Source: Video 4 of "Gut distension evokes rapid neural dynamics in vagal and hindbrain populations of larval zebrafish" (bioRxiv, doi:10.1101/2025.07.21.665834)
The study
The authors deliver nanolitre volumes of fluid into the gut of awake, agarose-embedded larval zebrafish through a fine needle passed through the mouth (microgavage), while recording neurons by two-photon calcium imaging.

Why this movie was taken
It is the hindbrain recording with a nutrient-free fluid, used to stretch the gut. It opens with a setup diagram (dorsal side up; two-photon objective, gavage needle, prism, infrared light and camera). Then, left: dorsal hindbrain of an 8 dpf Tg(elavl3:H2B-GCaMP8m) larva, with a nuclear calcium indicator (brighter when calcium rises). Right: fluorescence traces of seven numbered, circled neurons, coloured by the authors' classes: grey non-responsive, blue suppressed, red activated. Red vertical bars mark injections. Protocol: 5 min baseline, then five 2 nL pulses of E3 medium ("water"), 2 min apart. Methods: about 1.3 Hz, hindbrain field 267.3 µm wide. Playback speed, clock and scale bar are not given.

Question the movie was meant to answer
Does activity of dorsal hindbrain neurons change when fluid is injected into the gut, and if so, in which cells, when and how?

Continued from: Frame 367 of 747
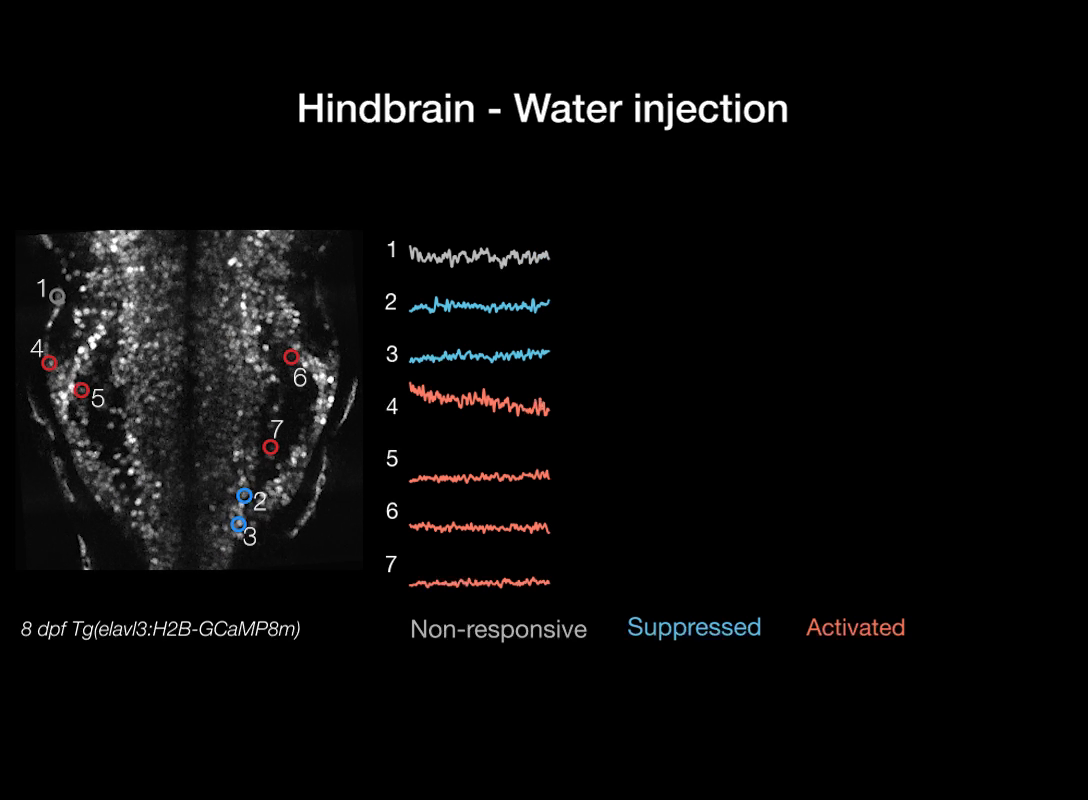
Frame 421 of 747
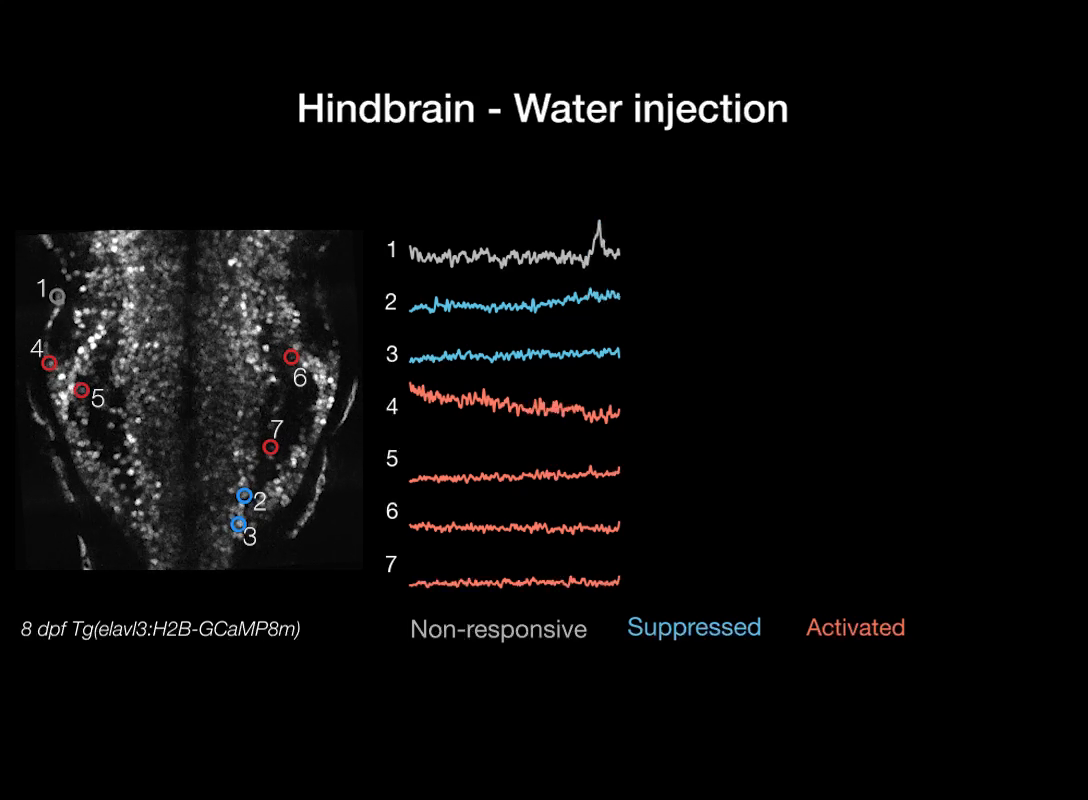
The hindbrain is active on its own before any fluid reaches the gut: no injection has been marked, yet neuron 1 fires its largest calcium transient so far, rising steeply and falling back almost as fast. This is probably a burst of spikes. Neuron 4, on the same lateral edge, dips at about that time, but the tissue flanking the brain stays put and almost no other nuclei change, so a local event fits better than a tissue shift or a brain-wide arousal. Neuron 1's event shows why "non-responsive" need not mean silent: a cell can be active without following gut filling.

Neuron 2 climbs slowly to a higher plateau while its neighbour 3 barely rises, which suggests increasing drive to that one cell, though focal drift could contribute. The climb gives neuron 2 more calcium to lose, so a later fall must be locked to the pulses to count as suppression. Neurons 5 to 7 stay near baseline apart from small blips, so the earlier "quiet baseline" holds for them but not for the whole set.

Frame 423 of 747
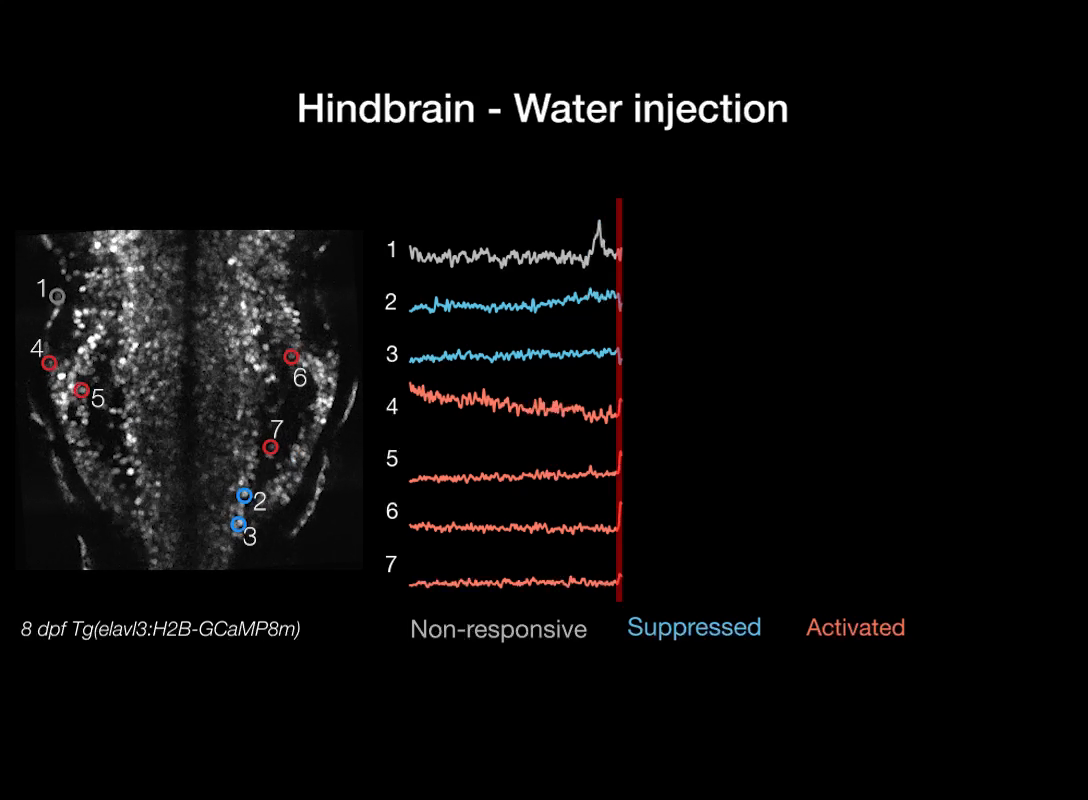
The first pulse of E3 enters the gut, and the hindbrain traces respond within seconds in both directions. At the injection mark, neurons 5 and 6 rise steeply out of their flat baselines, neuron 4's trace reverses its long decline, and neuron 7 makes only a small step so far. Neurons 2 and 3 drop together, with 2 losing most of its recent climb, while neuron 1 stays within its usual fluctuation.

Responding cells lie on both sides, so the signal probably reaches the hindbrain bilaterally. Gut stretch carried by vagal afferents could excite the rising cells, with local inhibition silencing 2 and 3, although touch or swallowing could also contribute.

The injection also moves the head tissue: the bright strips flanking the brain, probably skin or pigment cells, shift outward on both sides, parting by about 1 µm, far beyond their resting jitter. Such strain could slide nuclei out of focus or out of their measuring regions and move traces either way, especially as nuclear calcium usually falls slowly. The paired drop in 2 and 3 is therefore not yet proof that they stopped firing.

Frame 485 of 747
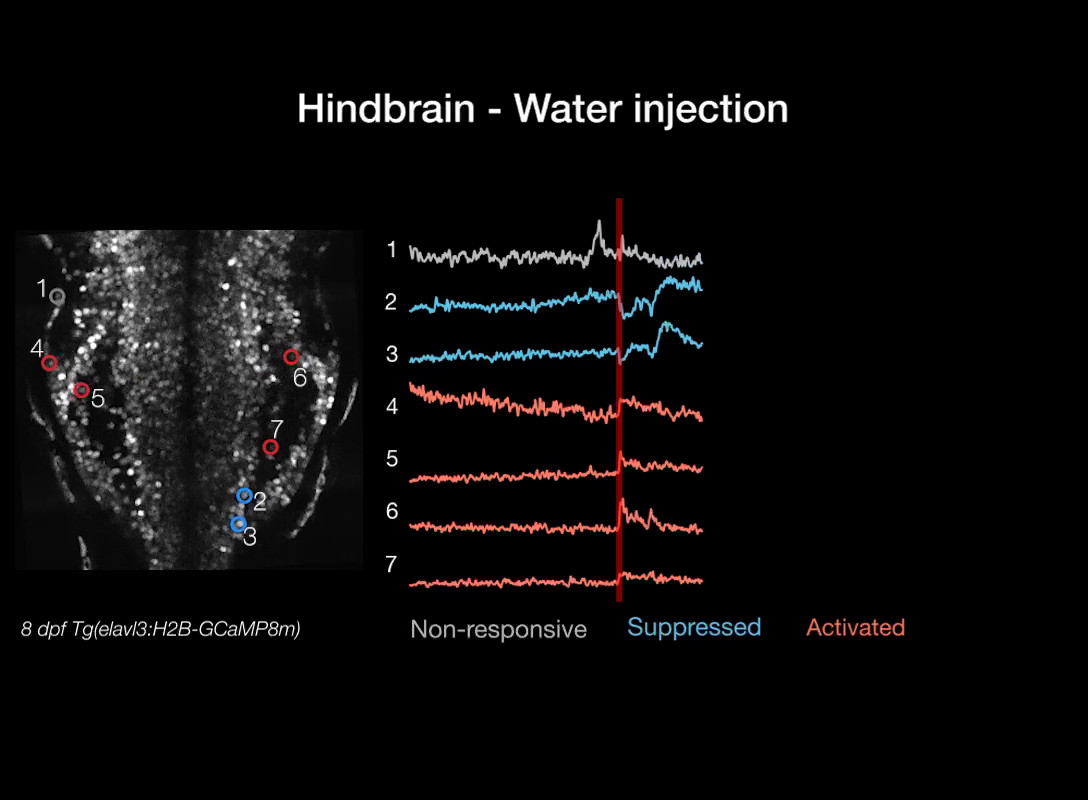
The first pulse sets off a response that unfolds over roughly two minutes, with a different time course in each cell. Neuron 6 peaks and falls within seconds, 5 settles on a raised plateau, 4 sinks back towards its pre-pulse level, and 7 holds a small step that slowly fades. The shifted tissue relaxes too, losing about half of its roughly 1.7 µm outward spread within half a minute, so a slow recovery alone does not prove neural activity. The brain around 2 and 3 slid about 1 µm toward the head, while tissue around 5 hardly moved, which makes 5's rise more secure. Neuron 4's circled nucleus dims in the image as its trace rises, so its activation is doubtful.

Neuron 2 stays low for about 20 seconds, whereas 3 dips only briefly. About 45 seconds after the pulse, with no injection marked, some 50 of about 350 nuclei brighten across both sides and few dim, while the flanking tissue barely moves; neuron 6 peaks again as 2 and 3 dip. The pattern differs from the injection's, so this is probably a widespread spontaneous burst, perhaps a swim attempt or a gut event, and not a replay. Neurons 2 and 3 then climb above baseline, 2 holding high while 3 declines, as nuclei along both caudal margins brighten. With the tissue nearly still, this probably is real excitation in cells labelled "suppressed". Neuron 1 makes just a brief blip at the pulse, then drifts slightly down.

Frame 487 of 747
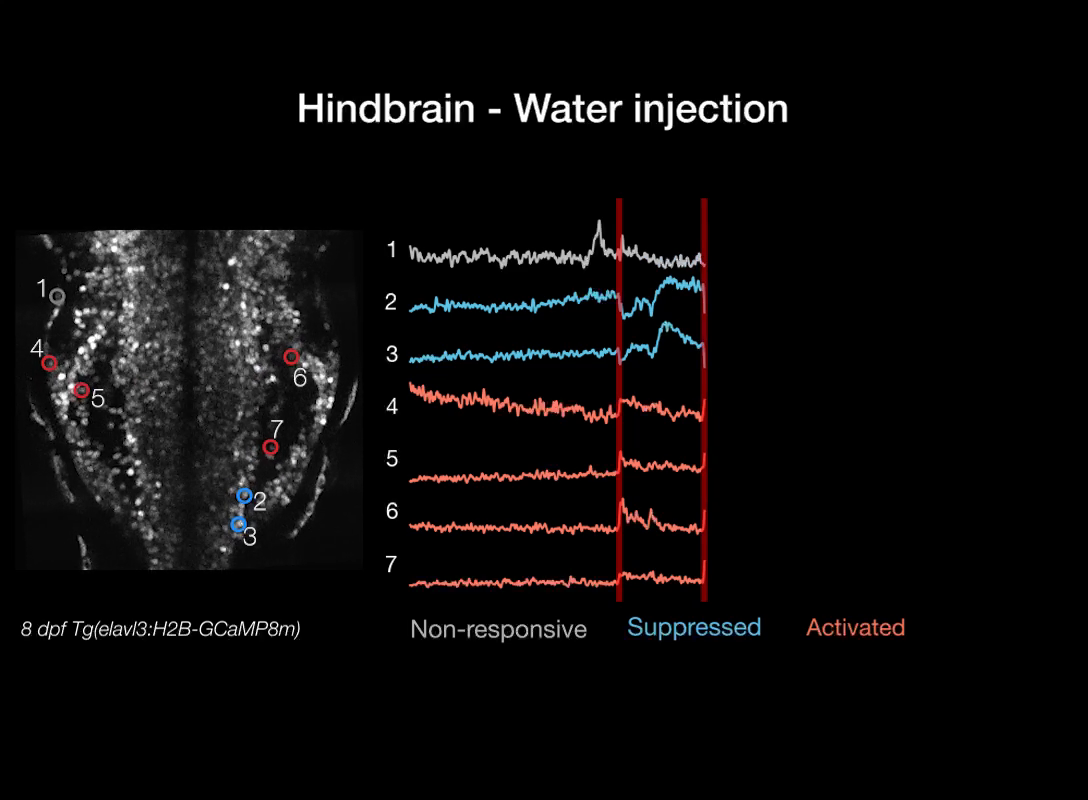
The second E3 pulse enters the gut and the hindbrain traces repeat their two-way response, so the cell classes now follow the injections and not chance. At the new mark, neurons 2 and 3 drop steeply while 4 to 7 turn upward together; neuron 1 stays within its usual fluctuation. The same cells move the same way about two minutes apart, which fits gut stretch exciting one group while probably inhibiting another.

Neuron 3 falls further than at the first pulse, to below its original baseline, so it loses more than the remaining overshoot. Neuron 7 already rises more than before, perhaps because the gut still holds fluid from the first pulse and stretches further, or because the circuit is sensitised.

Repetition cannot exclude movement, since the first injection visibly strained the tissue and each one could do so alike, and these drops are fast for nuclear calcium. That strain took over a minute to relax, so duration alone will not separate the two.

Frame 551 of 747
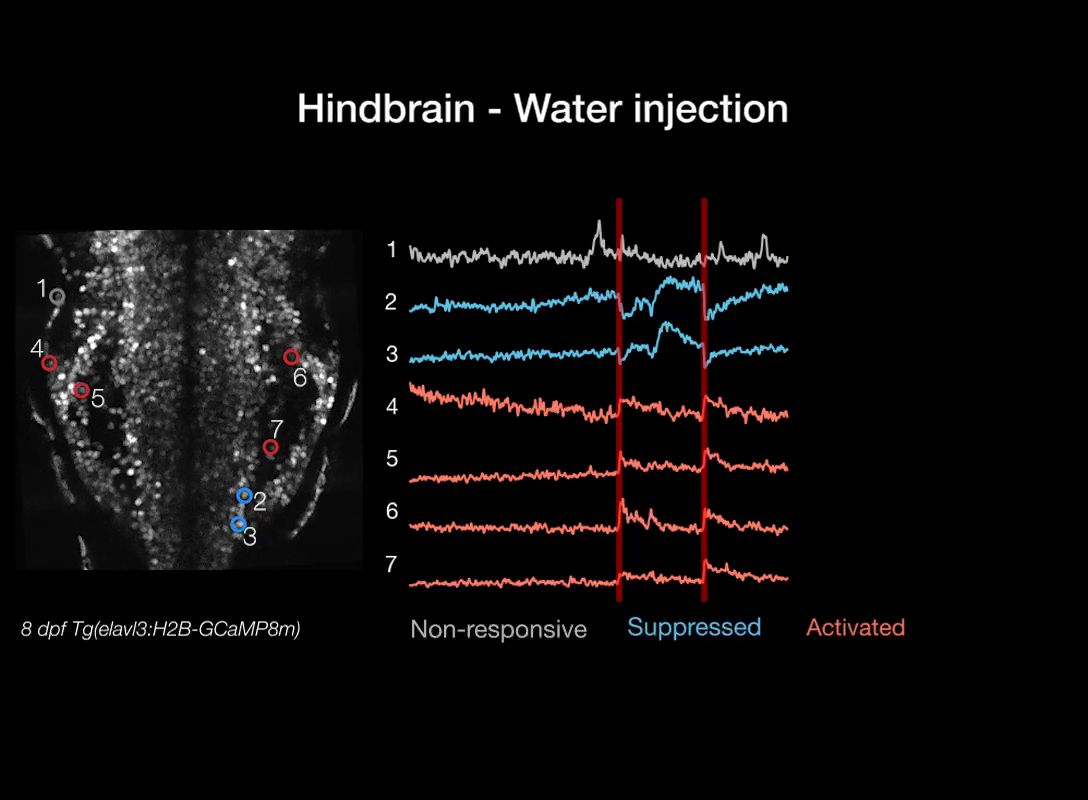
The hindbrain relaxes from the second pulse over nearly two minutes, with opposing recoveries: suppressed neurons regain calcium signal while activated ones lose it. Neuron 2 climbs slowly, and 3 returns sooner to around its original baseline. Neuron 4 falls back and fluctuates, 5 settles onto its earlier raised plateau, and 6 and 7 decay over tens of seconds. This could reflect fading stretch drive as the gut accommodates or moves fluid onward, or as afferents adapt, with slow nuclear calcium clearance prolonging the decay.

The tissue again spread outward by about 1.8 µm and relaxed over about a minute, and the brain around 2 and 3 again slid about 1 µm toward the head. The recoveries therefore do not rule out movement, least of all in 2 and 3. Neuron 5, in tissue that hardly moved, remains the most secure responder.

Neuron 6 shows no second peak this time, and 2 and 3 show neither a second dip nor a large overshoot. Neuron 3's deeper drop without overshoot weakens simple rebound; that earlier sequence was probably a separate event. Neuron 7 peaks higher than at the first pulse but 6 lower, arguing against uniform sensitisation. Neuron 1 fires two brief transients away from the injection, so it is active but not following the pulses.

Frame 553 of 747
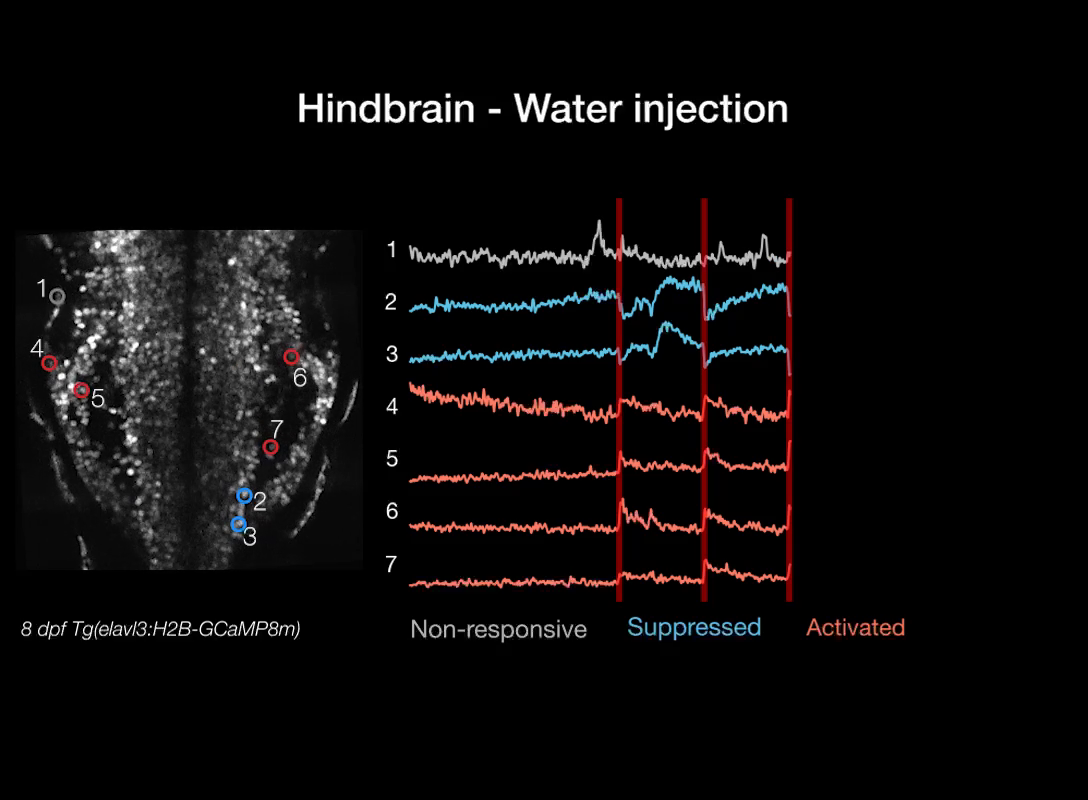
The third E3 pulse reaches the gut and the hindbrain traces again respond in both directions within seconds, with no general loss of response after about two minutes of recovery. Neurons 4 to 7 rise abruptly while 2 and 3 plunge; neuron 1 makes only a small upward step, well below its spontaneous transients.

Neuron 5 already exceeds its earlier peaks and 4 slightly does too, whereas 6 and 7 are so far near their second-pulse heights. Neuron 3 reaches its lowest level yet, but only because it starts lower than at pulse two: the drop itself is about the same size. Larger responses in some activated cells could mean fluid is accumulating and stretching the gut further, with each cell tuned differently to distension.

The flanking tissue is moving outward again, and the drops remain surprisingly fast for nuclear calcium, so injection-locked displacement probably contributes to this first step, particularly in 2 and 3.

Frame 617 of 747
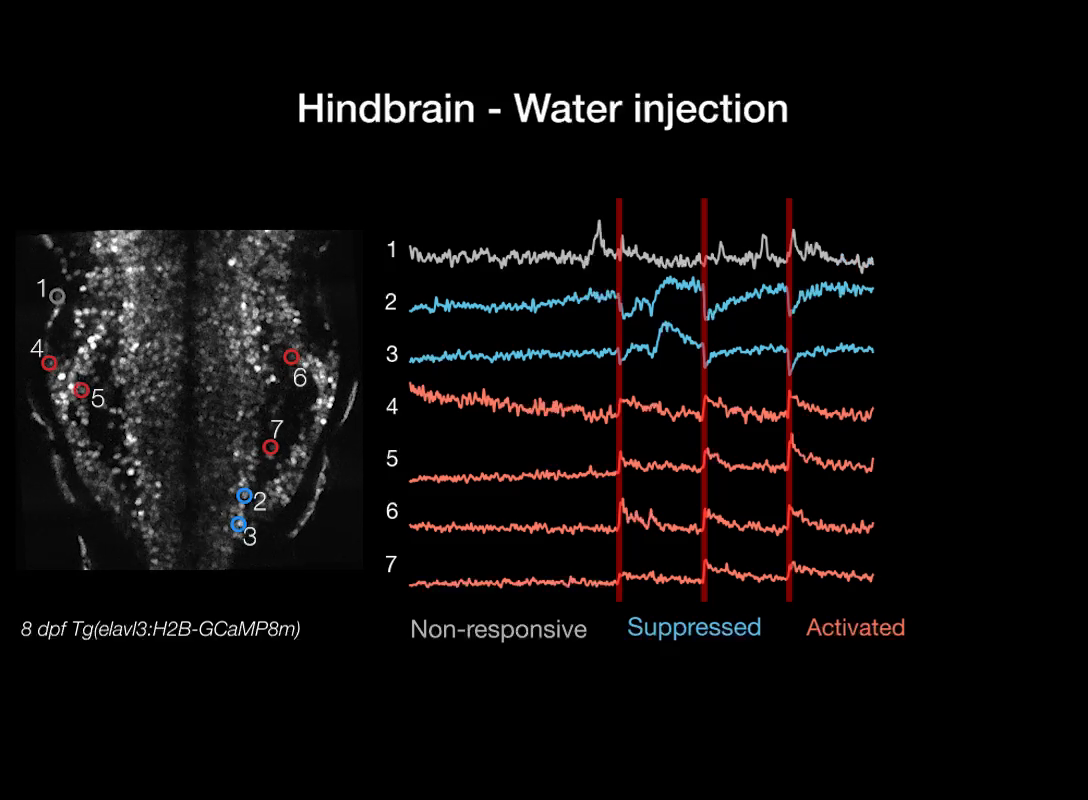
The hindbrain recovers from the third pulse over roughly two minutes, and the suppressed cells rebound sooner than the activated ones fully settle. Neuron 3, despite reaching its lowest level, is back near baseline within about 20 seconds. Neuron 2 regains its high plateau in under a minute, faster than after pulse two. Lingering stretch-driven inhibition should have kept them low longer, so their dip tracks the sudden onset of the injection, either of distension or of the tissue shift, more than the total fluid retained.

Neuron 5 makes its largest response yet and decays over about a minute to its raised plateau, while 4 returns near its pre-pulse level. Neurons 6 and 7 do not clearly exceed their second-pulse peaks before fading, so any build-up is cell-specific. The tissue around 5 hardly moves, so its large rise is probably neural.

Neuron 1, which I described as barely stepping up, goes on to fire a transient comparable to its spontaneous ones. With no such event at pulse two, this could be coincidence or arousal from the injection. The outward tissue spread again relaxes over about a minute, alongside these recoveries.

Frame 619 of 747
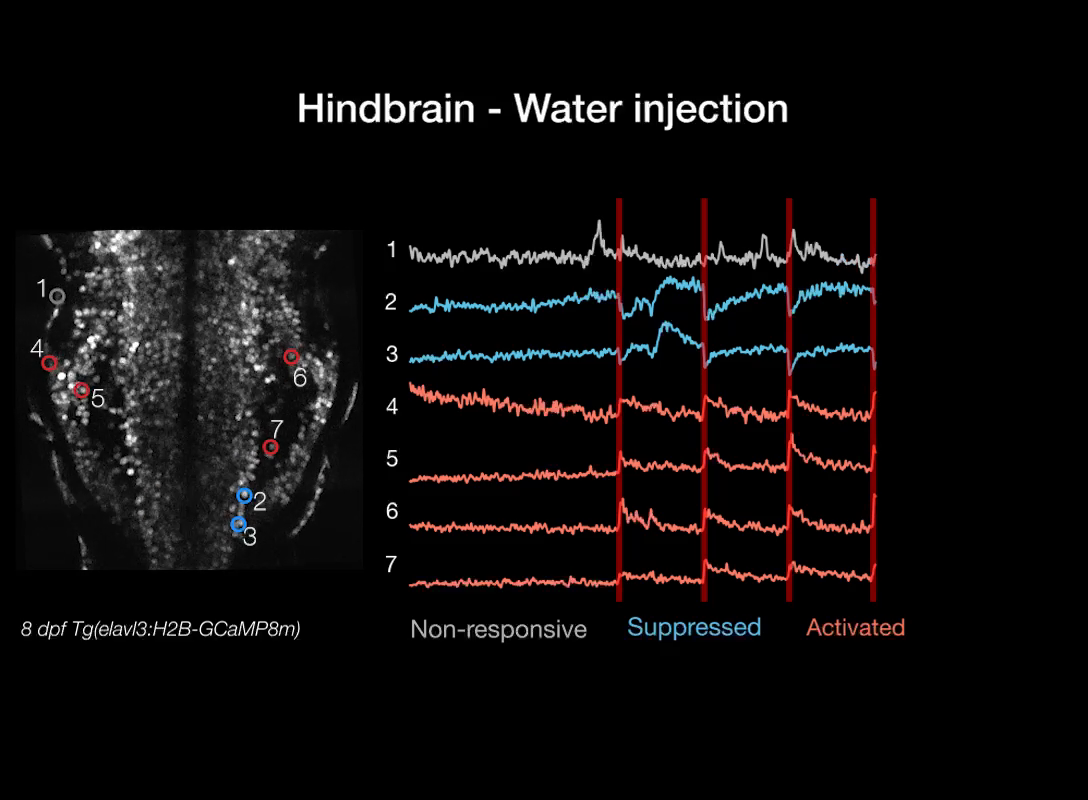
The fourth E3 pulse enters the gut and the hindbrain repeats its two-way response: neurons 4 to 7 turn sharply upward together, while 2 and 3 lose calcium signal within seconds. Four such reversals, each locked to an injection, make chance firing very unlikely, but the tissue flanking the brain also jumps outward once more, by about 1.6 µm, so injection-locked movement is a standing alternative.

Neuron 6 already slightly exceeds its first-pulse peak after two weaker responses, so its earlier decline was not progressive fatigue. Neuron 5 is so far below its third-pulse peak, 4 is close to its own, and 3 has not fallen as deeply as last time. This unevenness argues against one simple build-up of gut stretch driving every cell. Pulse-to-pulse differences in gut contraction, swallowing or arousal could shift the balance between cells, but these traces are still moving.

Neuron 1 takes only a small step up, so whether its transient after pulse three was injection-related remains open.

